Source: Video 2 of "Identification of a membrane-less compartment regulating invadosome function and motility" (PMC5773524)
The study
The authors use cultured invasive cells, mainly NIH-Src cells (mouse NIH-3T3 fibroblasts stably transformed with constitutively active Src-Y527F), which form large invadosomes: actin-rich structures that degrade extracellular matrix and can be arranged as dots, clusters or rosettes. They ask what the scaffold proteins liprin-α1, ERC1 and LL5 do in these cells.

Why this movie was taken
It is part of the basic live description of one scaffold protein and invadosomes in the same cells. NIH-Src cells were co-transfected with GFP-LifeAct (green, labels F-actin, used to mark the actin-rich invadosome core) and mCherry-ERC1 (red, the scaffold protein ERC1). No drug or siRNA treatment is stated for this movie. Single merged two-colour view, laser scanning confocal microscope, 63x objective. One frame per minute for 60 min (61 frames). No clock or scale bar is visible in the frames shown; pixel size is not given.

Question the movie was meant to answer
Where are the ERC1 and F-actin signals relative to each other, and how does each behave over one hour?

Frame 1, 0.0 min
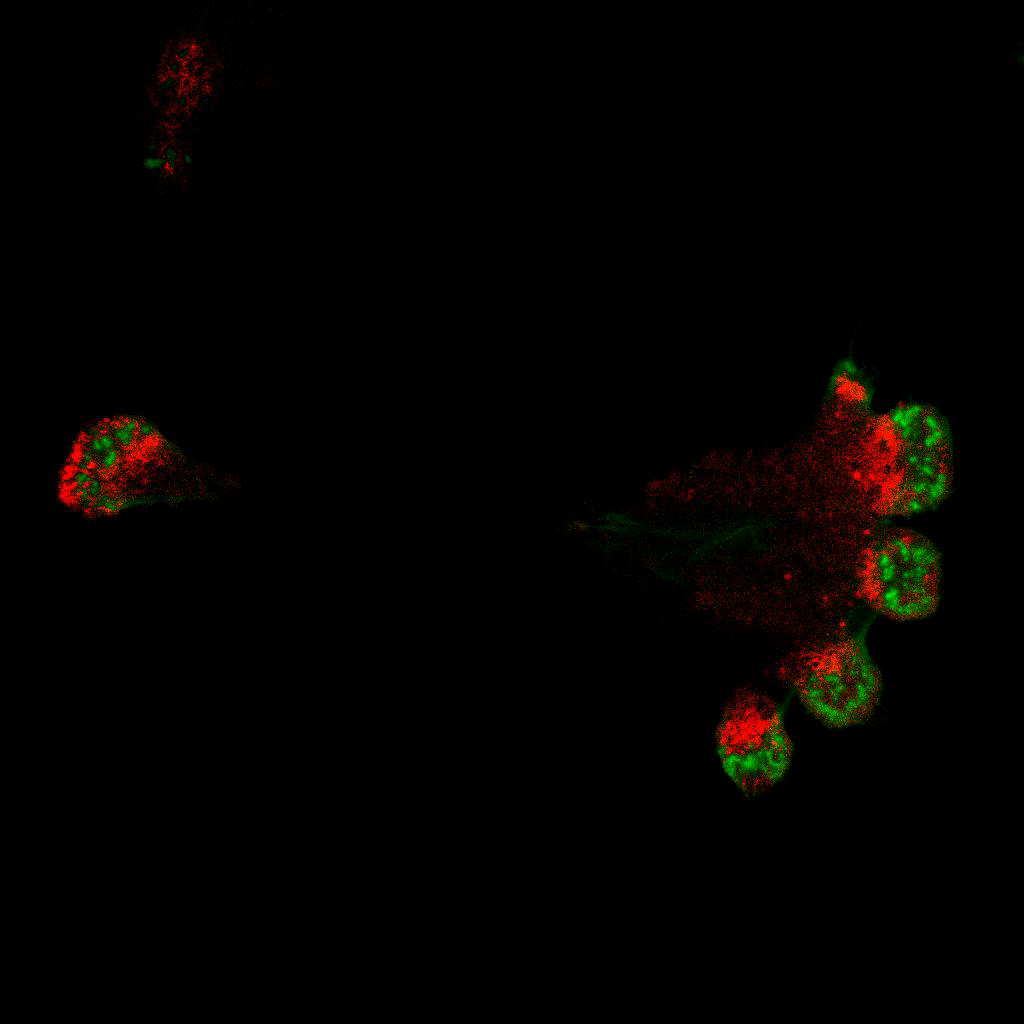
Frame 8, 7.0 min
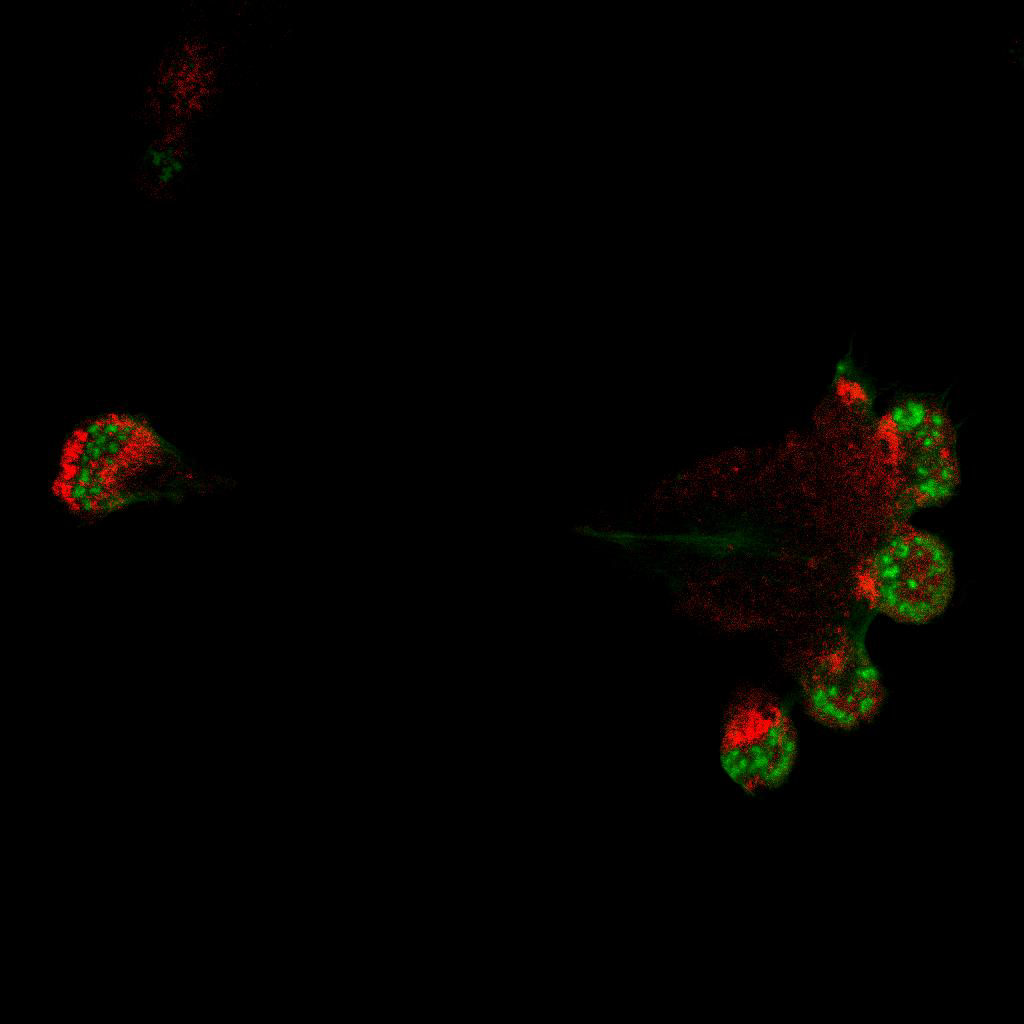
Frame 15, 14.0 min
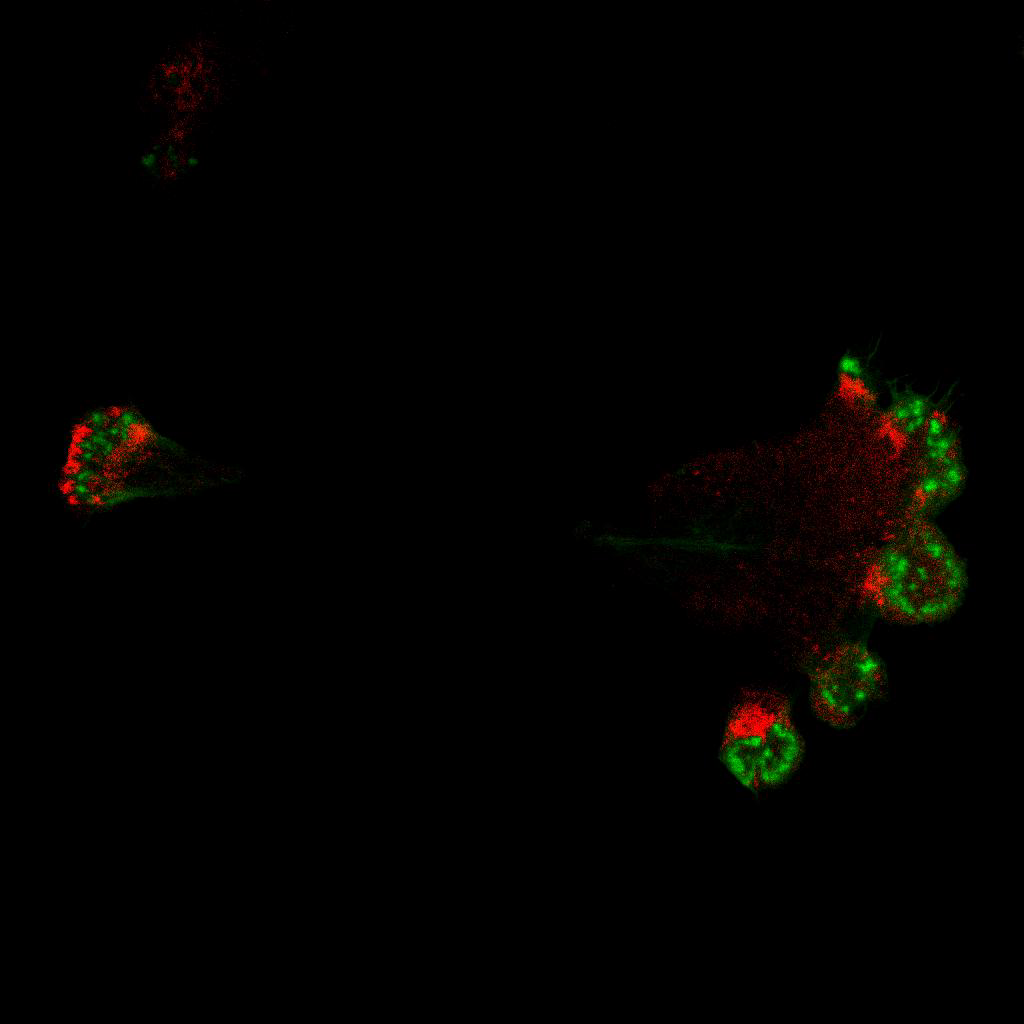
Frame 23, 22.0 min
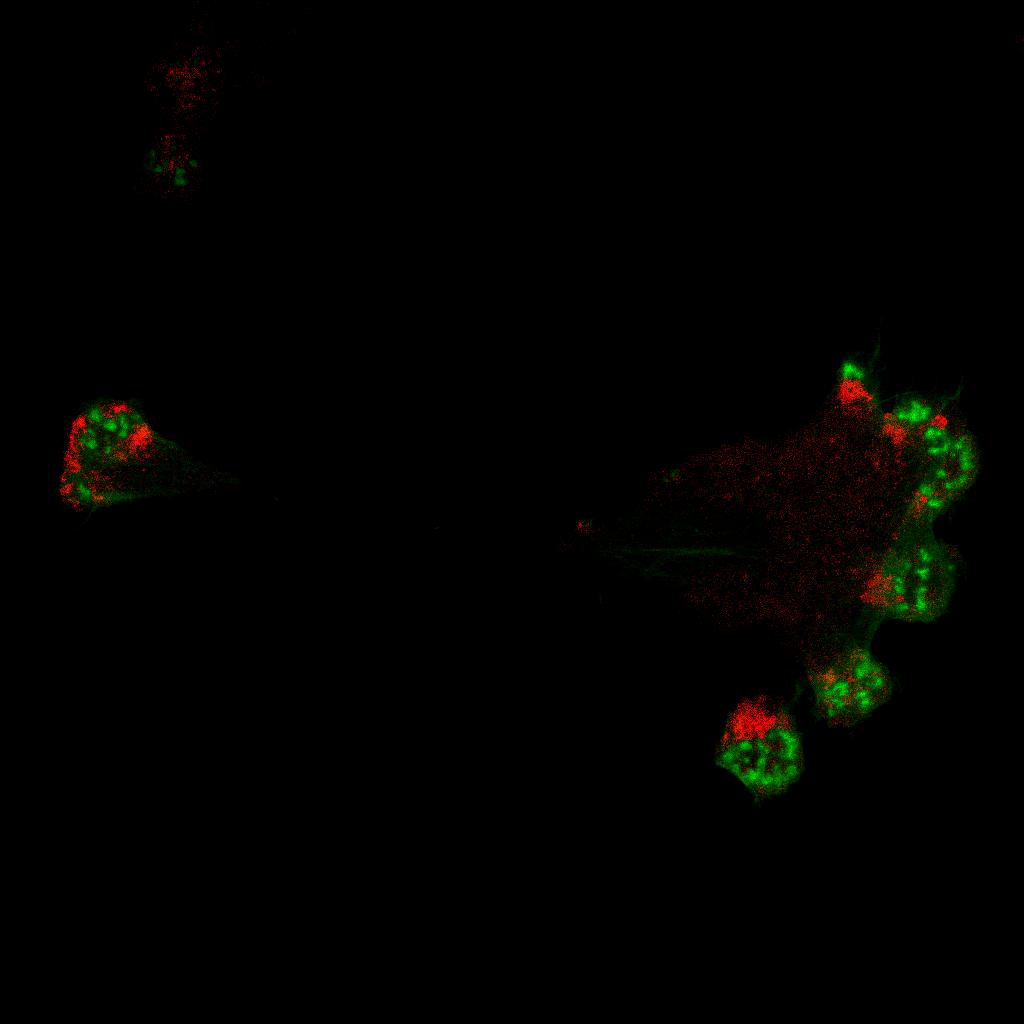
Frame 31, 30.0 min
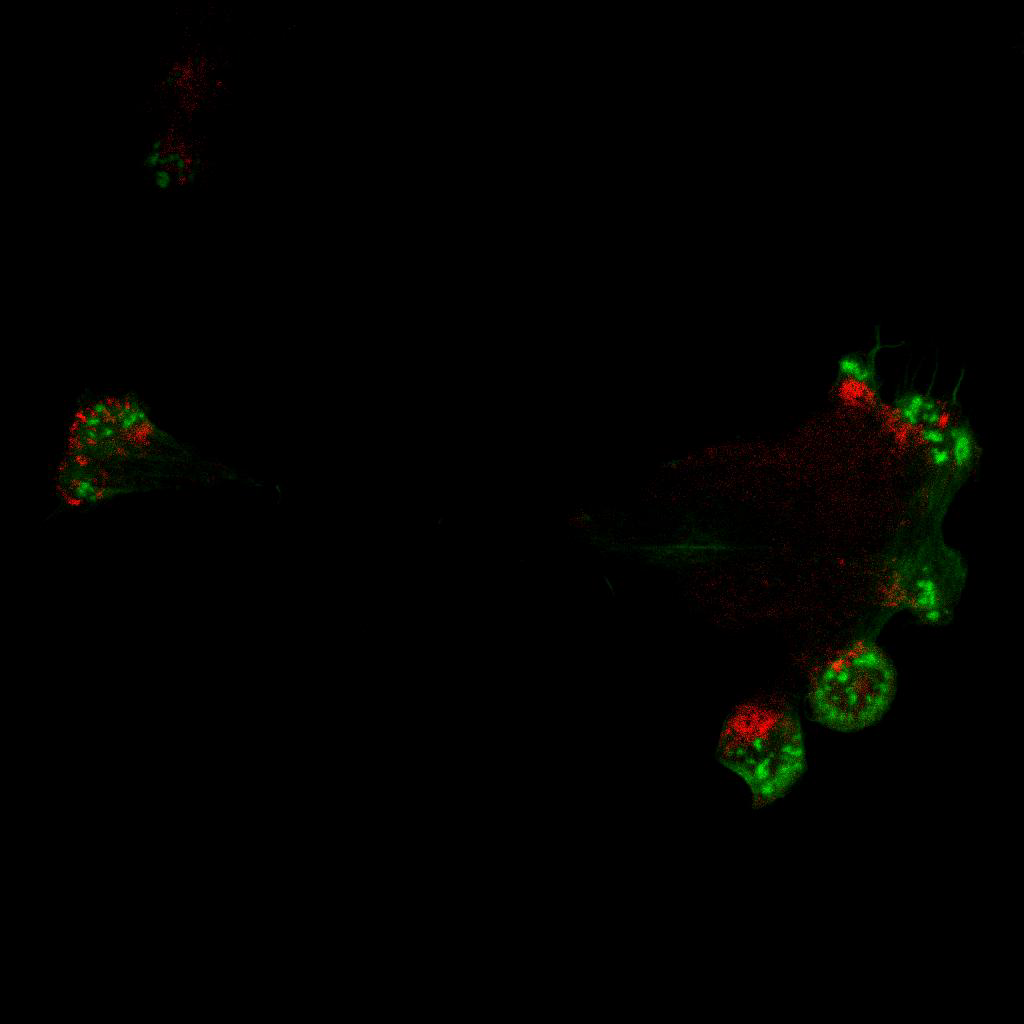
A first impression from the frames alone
Diffuse body ERC1 almost disappears while one platform stays dense, which uniform bleaching with fast exchange does not readily explain. Body ERC1 is clear at 0 min and nearly absent by 60 min, yet the uppermost lobe's band remains dense. The notes attribute most dimming to bleaching. If platform ERC1 exchanges with cytosol in tens of seconds, as reported for edge platforms in other cells, bleaching over minutes should lower both pools by a similar factor. The contrast therefore suggests net ERC1 concentration into a favoured platform, or a slowly exchanging fraction there. Display floor, focus drift and thinning of the cell body could also produce it.

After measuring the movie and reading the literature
ERC1 patches regroup while the red label fades
The red scaffold signal fades across three cells over an hour, but in one of them one of five patches first fades too, then regrows beside an actin cluster while its small neighbour vanishes, so it did not simply stay bright throughout.

What cannot be tested comes first: without raw data, a z-stack or a cytosolic red control, neither the bleaching rate nor the hidden black level is known. The one other movie with ERC1 does not repeat the effect (0 of 1): over 15 min one cell's bands lost 19% and its body nothing.

ERC1 collects in patches beside invadosomes, actin-rich structures that digest matrix. The first reader saw diffuse ERC1 nearly vanish over an hour while one patch stayed dense. The endpoint contrast is real in the one large cell: two body boxes that stay inside it fell 7.3 to 1.7 and 19.4 to 3.2, the band's brightest 400 pixels only to 0.69. But 'stayed dense' is wrong. For about 30 min this lobe faded with the cell: its summed red fell to 0.33 and its bright area shrank more than threefold.

Then one of five lobes recovered. Its brightest 1000 pixels rose 1.21-fold and 400 pixels 1.12-fold, mostly at 33-40 min, as the actin cluster reorganised. Its brightest 100 pixels merely held (1.02), and its sum did not rise (0.94-0.98). Meanwhile the whole cell fell to 0.56, three other lobes to 0.53-0.68 and the second cell's platforms to 0.43. So the patch grew again in area; it did not become brighter at its core.

Clipping matters: background is zero in 50 of 61 frames, and early bright pixels are saturated. For assumed floors of 0, 3 or 8, the lobe's share of the cell's ERC1 falls and recovers, but the net gain over the hour disappears at 8. Net concentration is therefore not established. Its green signal also rose 1.27-fold, so local height or focus may help.

A slow fraction fits the constant core but not the regrowth, nor the second cell, whose platforms fell to 0.21. FRAP in the paper shows about 70% recovery, half-time 40 s.

The tip lobe lost ERC1 and actin after 32 min. Transfer to its neighbour is a guess from one coincidence, and two other lobes' shares rose too.

Fig. 2D-F shows this cell without plotted intensities, and the text calls both structures dynamic. The nearest papers report fast ERC1 exchange and structures that disappear when protrusion halts. I conclude: field-wide fading exaggerated by display cut-off, plus known remodelling of ERC1 compartments, at 0.65. What remains new is a single per-lobe time course. Photoactivating ERC1 in a collapsing tip, with a cytosolic red control, would test transfer.

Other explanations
1. Slowly exchanging fraction held in the band. For: about 30% does not recover in FRAP; the brightest 100 px hold constant from 30 to 58 min (148 to 150), which a protected pool could also give. Against: the bright area shrank and regrew in a changed outline, the 1000-px mean rose x1.21, and the second cell's platforms faded to 0.21. 0.1.
2. Display cut-off alone. For: background is 0 in 50 of 61 frames; a floor of 5 would change the body's whole-hour decay from about 0.16 to about 0.40, against 0.31 for the lobe sum, so it can explain the whole-hour contrast (which includes the flawed body box). Against: it does not explain regrowth or divergence between lobes of similar brightness. The noise test could not measure the floor. 0.1 as sole cause.
3. Local focus or thickening. For: upper-lobe green sum rises 1.27x. Against: total green is flat, and the lobe's green sharpness index does not improve (0.023 to 0.018). 0.15; not excluded.
4. The tip's patch slides into the band rather than dissolving. The two lie close together at 35-38 min, but the tip patch then fades in place. Cutting the tip-side corner out of the upper box leaves the refill unchanged (share 0.21 to 0.36). Not separable from exchange at one frame per minute; a variant of the best explanation.

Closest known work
Nearest: PMC5773524 (source, passages opened): same cell, rapid ERC1 exchange, compartments that change shape continuously. Left as new: only the per-lobe time course, one fall-and-refill and one collapse.
PMC6753080 (passages opened): ERC1 platforms in MDA-MB-231 recover with t1/2 19.9 s to 66%; for COS7 droplets, depletion of the cytosolic tagged pool is offered as one cause of incomplete recovery. Same: fast exchange, finite pool. Differs: no invadosomes, no comparison between platforms.
PMC5034239 (passages opened): liprin/ERC1/LL5 structures disappear when protrusion halts; ERC1 platforms around COS7 focal adhesions are relatively stable. Same: loss at a failing edge, like the tip. Differs: cell type and structure.
PMC10337942 (passages opened): blocking ERC1-LL5 disrupts platforms; the passages returned have nothing on intensity redistribution.
PMC5765046 (not opened, search hit): podosome rosettes arise de novo or by fission in Src-transformed fibroblasts.

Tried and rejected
Lobe boxes in a check were misplaced by montage labels and are not used. One body box lies partly outside the cell and is dropped. The noise-versus-mean fit for the black level gave a negative intercept and was discarded. 'The band's peak rises' is narrowed: it holds for the 400 and 1000 brightest pixels, not for the 100 brightest. Whole-hour net concentration is rejected as not robust (share 0.28 to 0.27 with floor 8; start values clipped at 255). The tip's lack of early fading is not interpreted, because of saturated pixels. 'One favoured platform' is weakened, since mid and low1 also gained for a time.

